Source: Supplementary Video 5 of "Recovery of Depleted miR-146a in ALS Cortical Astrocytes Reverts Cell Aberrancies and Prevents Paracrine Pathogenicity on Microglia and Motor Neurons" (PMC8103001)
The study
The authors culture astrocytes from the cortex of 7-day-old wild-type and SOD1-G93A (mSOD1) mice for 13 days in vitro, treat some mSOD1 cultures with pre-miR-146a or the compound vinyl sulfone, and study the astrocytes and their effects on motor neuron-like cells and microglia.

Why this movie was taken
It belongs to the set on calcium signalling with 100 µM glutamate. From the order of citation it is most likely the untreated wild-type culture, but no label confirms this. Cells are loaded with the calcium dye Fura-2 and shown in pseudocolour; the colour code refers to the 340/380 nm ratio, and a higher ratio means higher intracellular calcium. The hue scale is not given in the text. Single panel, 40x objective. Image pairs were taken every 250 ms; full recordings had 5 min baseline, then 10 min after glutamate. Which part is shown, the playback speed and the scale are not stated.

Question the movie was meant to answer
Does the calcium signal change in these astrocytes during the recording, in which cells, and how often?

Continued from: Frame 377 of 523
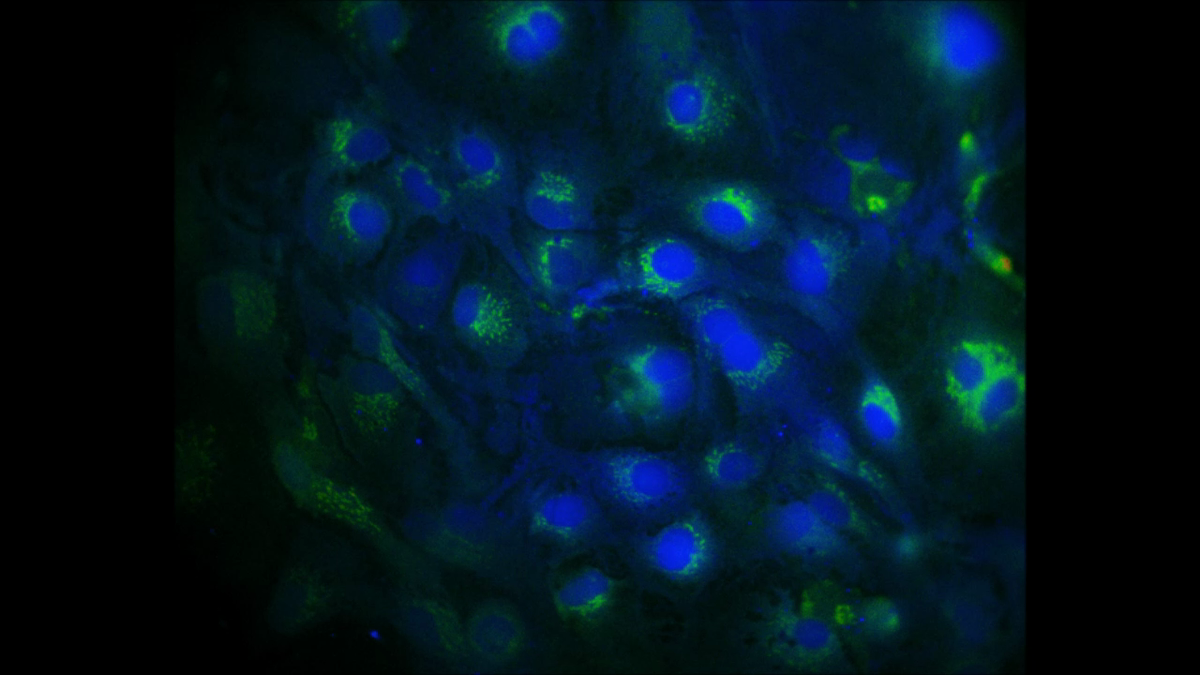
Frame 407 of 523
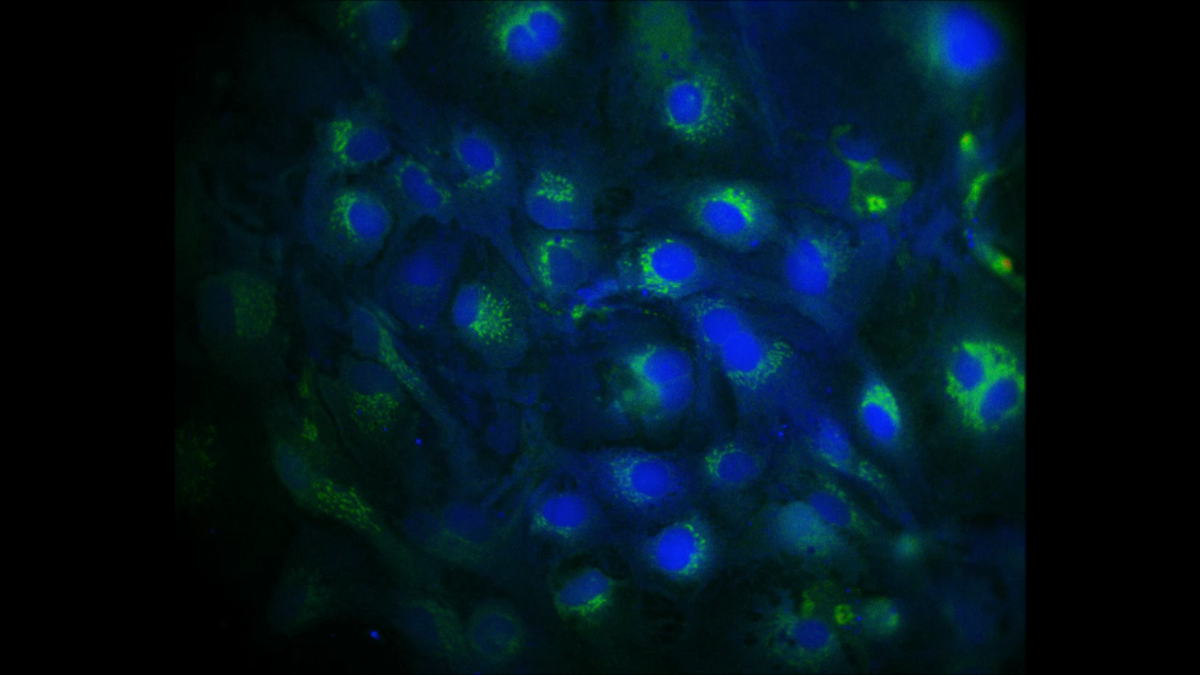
The astrocyte below the spindle-shaped cell carries its calcium rise to a peak and begins to ease. Its nucleus and thin cytoplasm have climbed well past their frame 377 ratio by frame 391 and are slightly lower, but still high, at frame 406. If the movie evenly spans the full recording, it stays high for at least about 25 seconds, after a climb spread over several images, whereas the earlier pair lost most of its rise between two images. Continued IP3-driven release, calcium entry or slow pumping could sustain it. The overlapping nucleus stays near rest, supporting the two-cell reading.

The dim astrocyte near the upper edge is quieter at frame 391, then makes its strongest rise so far at frame 406. Rises at about frames 256, 331, 376 and 406 show repeated store release with gaps that shorten from five images to two. Two images is the shortest gap such sampling can show, so the true rhythm may be faster.

The binucleate cell at the field's edge slowly eases, the long cell at the left margin loses its weak rise, and the thin strand beside the earlier pair shifts again, clearly, at frame 406 without its owner showing. Most other cells remain at rest, so each active cell probably keeps its own rhythm.

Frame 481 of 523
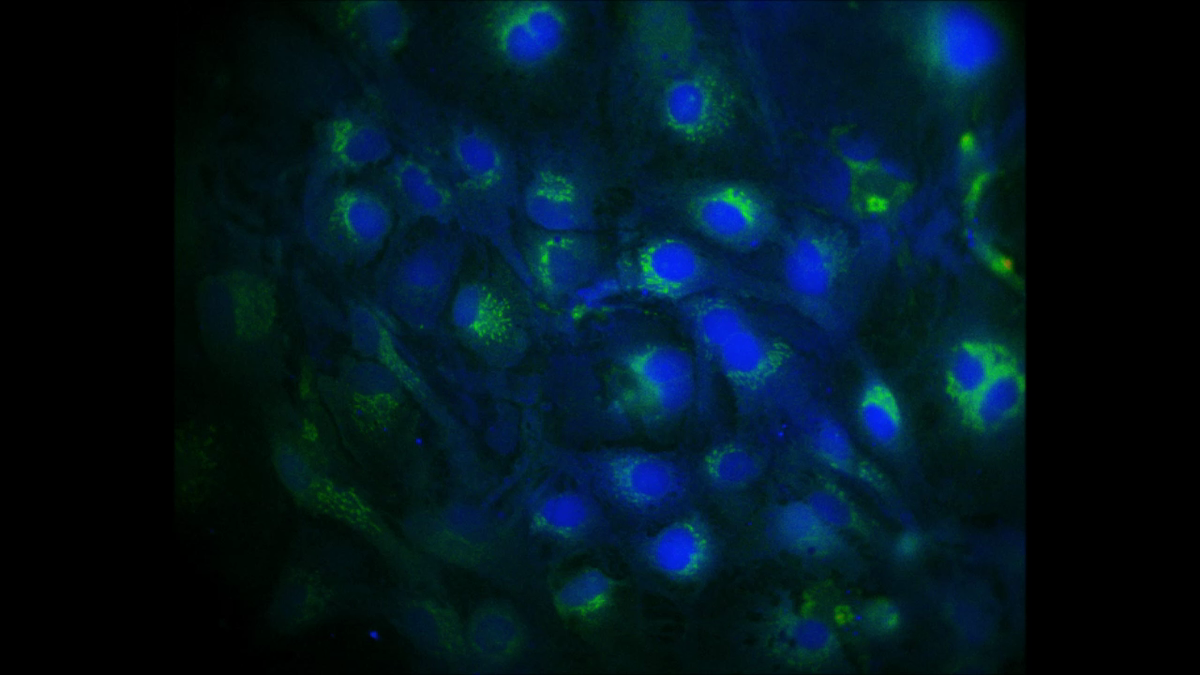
The astrocyte below the spindle-shaped cell clears part of its calcium, then raises it again. Its nucleus and cytoplasm fall through frames 421 and 436 but level off with about a third of the rise left, climb again at frame 466, and are higher still at frame 481, though well below the first peak. A partly refilled endoplasmic reticulum, or less IP3, could explain the smaller second rise; the raised floor suggests that release or entry never stops. The overlapping nucleus hardly follows.

The dim astrocyte near the upper edge quiets by frame 421, rises again near frame 451, dips, and rises once more at frame 481. It no longer returns to its first resting ratio between rises, so its oscillation rides on a raised baseline.

A dim territory between the long left-margin cell and the central cluster gives a brief, clear rise: it starts by frame 451, peaks at frame 466 and is well down at frame 481. The signal is faint and the owner unclear. The cell with radiating perinuclear grains and its dim neighbour begin a very slight upward drift. The binucleate cell at the field's edge is almost back at rest, and the central binucleate cell and most others stay there. Repeated release therefore stays confined to a minority of cells, without visible synchrony; whether glutamate drives it is still unresolved.

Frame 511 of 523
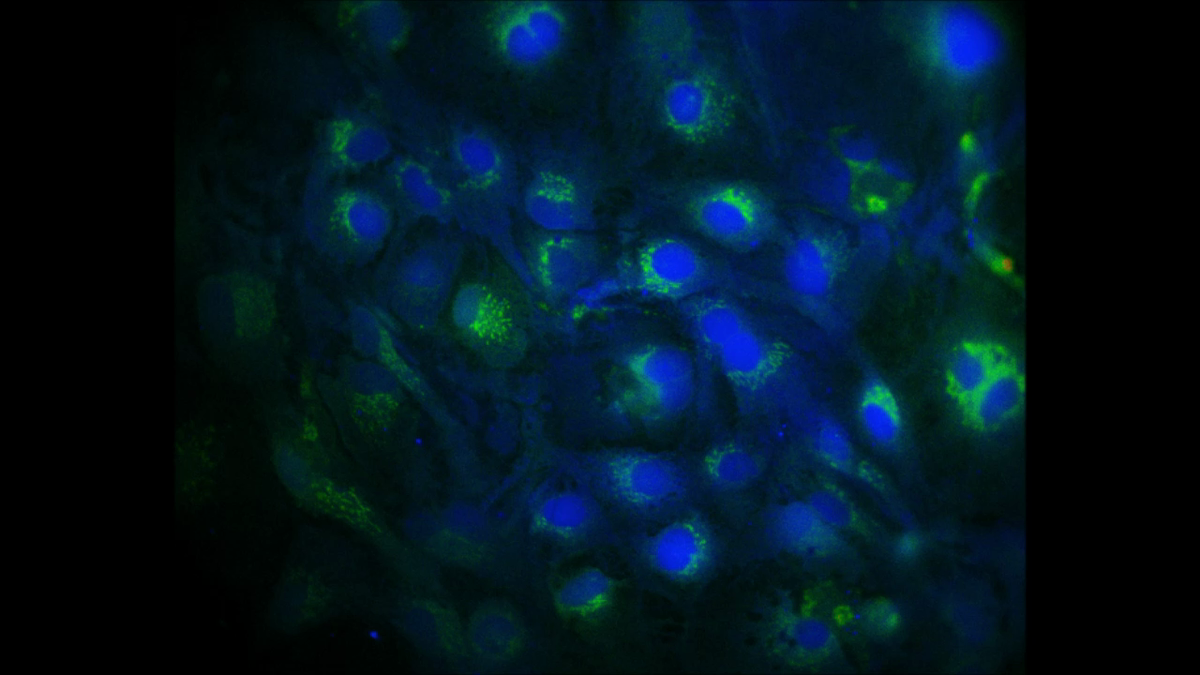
A new astrocyte joins the active group: the cell with radiating perinuclear grains, left of the central cluster, raises its cytosolic calcium late in this interval. Its nucleus creeps up through frame 496, then nucleus and thin cytoplasm shift clearly together at frame 511, making its territory easier to see. Such a creep before a jump fits IP3 or cytosolic calcium building toward the threshold for store release. Its dim neighbour drifts upward over the same images and is visibly raised at frame 511, though less. Shared IP3 through gap junctions, ATP or a common stimulus could link them, but neither clearly leads.

The binucleate cell at the field's edge repeats its earlier sequence. The thin cytoplasm beyond the spindle-shaped cell rises at frame 496, and the cell's two nuclei are clearly raised at frame 511 as that cytoplasm falls. The same order twice makes inward spread more convincing than chance, though one owner is not certain.

The astrocyte below the spindle-shaped cell loses its second rise between two images, yet returns only to its raised floor, not to rest. The dim astrocyte near the upper edge falls at frame 496 and edges up again at frame 511. The central binucleate cell and most others stay at rest. Late in the movie, more cells are active than early on, which neither proves nor excludes a glutamate response.

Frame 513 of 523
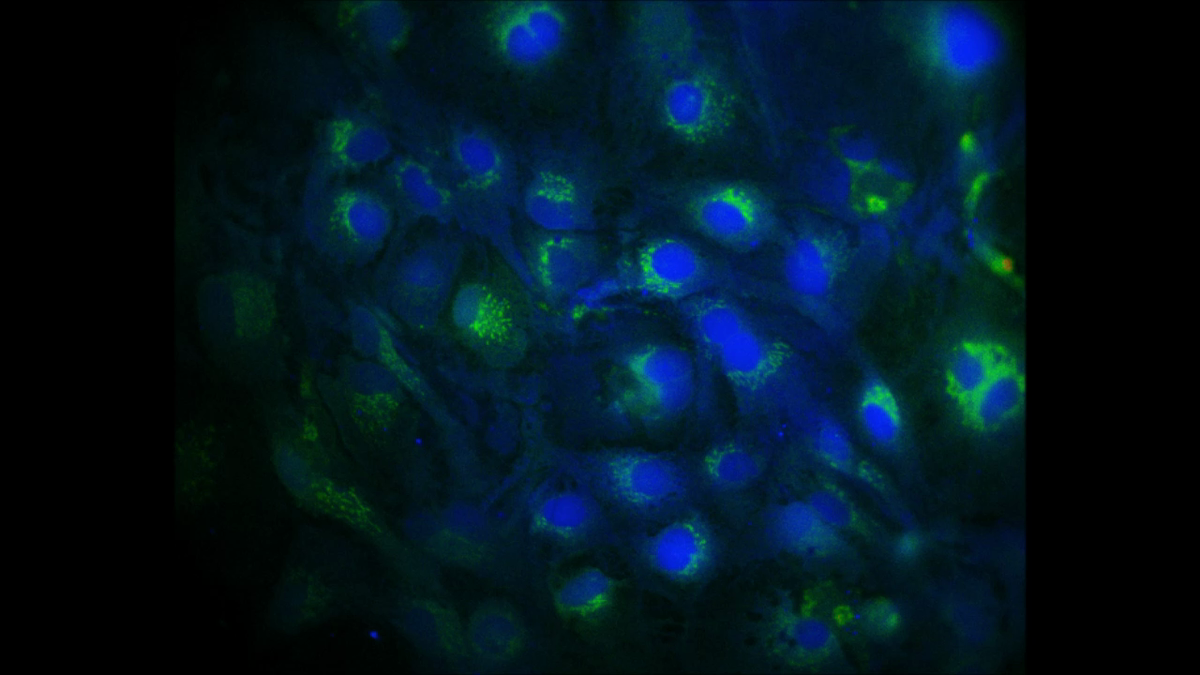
No change can be read here, because frames 511 to 513 show one held image: whether the astrocyte with radiating perinuclear grains is still climbing, level or starting to recover is unknown.

That single moment shows how far activity has spread. The cell with radiating grains, its dim neighbour and the binucleate cell at the field's edge are raised together, while the dim cell near the upper edge and the astrocyte below the spindle-shaped cell sit above their first resting ratios. These cells lie in separate parts of the culture with resting astrocytes between them, including the central binucleate cell. Independent release cycles that happen to overlap could produce this, as could a slowly acting common stimulus to which only some cells are sensitive.

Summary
Astrocytes signal through cytosolic calcium: in other cultures, glutamate acting on mGluR5 makes IP3, which releases calcium from the endoplasmic reticulum, and pumps then clear it. Most cells here stay near rest throughout. The movie shows only 35 separate images, each held for about 15 frames, so they lie about 26 seconds apart if they evenly span the 15-minute recording, which is unconfirmed; times below assume it. No rise appears before about frame 91. The crescent cell near the lower margin then rises (2.6 to 3.5 min) and its rounded neighbour peaks near frame 226 (6.5 min), recovering over more than a minute. A dim upper-edge cell rises first at 256 (7.3 min) and keeps repeating. Two central neighbours rise together at 301 (8.6 min) and are near rest by 331. The binucleate cell at the field's edge rises from 316 to about 361 and again by 511. The cell below the spindle-shaped one peaks at 391 (11.2 min), levels off above rest, then rises weakly again at 481. A dim territory left of the central cluster flashes at 466, and the cell with radiating grains rises at 511 (14.7 min). Release and pumping probably drive these cycles, though calcium entry could contribute.

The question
Yes, calcium changes, but in a minority of cells. About eight show a clear rise in nucleus and cytoplasm; a few other cells, thin strands and dim territories shift without a clear owner. Most rise once. The upper-edge cell rises about six times, two to five images apart, roughly 50 to 130 seconds; the edge binucleate cell and the cell below the spindle-shaped one rise twice. Frames 121, 226, 301, 361, 391, 406 and 511 show this best. Frequency is answered poorly, because events shorter than the image spacing are missed and a two-image rhythm is the fastest that can be seen. The movie cannot attribute the rises to glutamate: addition is unmarked, the first rise precedes its expected time near frame 174, and no synchronous response appears. Activity does grow after frame 301. Two companion recordings also show scattered rises without one culture-wide step.

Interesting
Calcium appears to spread from thin cytoplasm toward the nucleus. The crescent cell, the upper-edge cell's first rise and both rises at the edge binucleate cell show cytoplasm leading by about an image. Release or entry sites in thin processes could explain this; overlapping cells are the main alternative. Confidence is moderate. Test with the full-rate recording and a membrane marker to assign each territory.

Neighbours differ in coupling. The central pair rises in the same image, yet the nucleus overlapping the active cell at 391 to 406 stays near rest, and the crescent cell and its rounded neighbour peak about three minutes apart, too far for waves that travel at about 9 to 23 µm per second (PMC5640625). Selective gap junctions or receptor levels could explain this; chance is possible. Test with dye transfer and gap-junction or ATP-receptor blockers.

Recovery speed varies. The pair loses most of its rise between two images, while the rounded lower-margin cell takes over a minute and the cell below the spindle-shaped one never fully returns. Sustained entry or weaker pumping may be responsible. I am fairly sure of the difference, unsure of the cause. Test by removing external calcium, or blocking SERCA with thapsigargin.

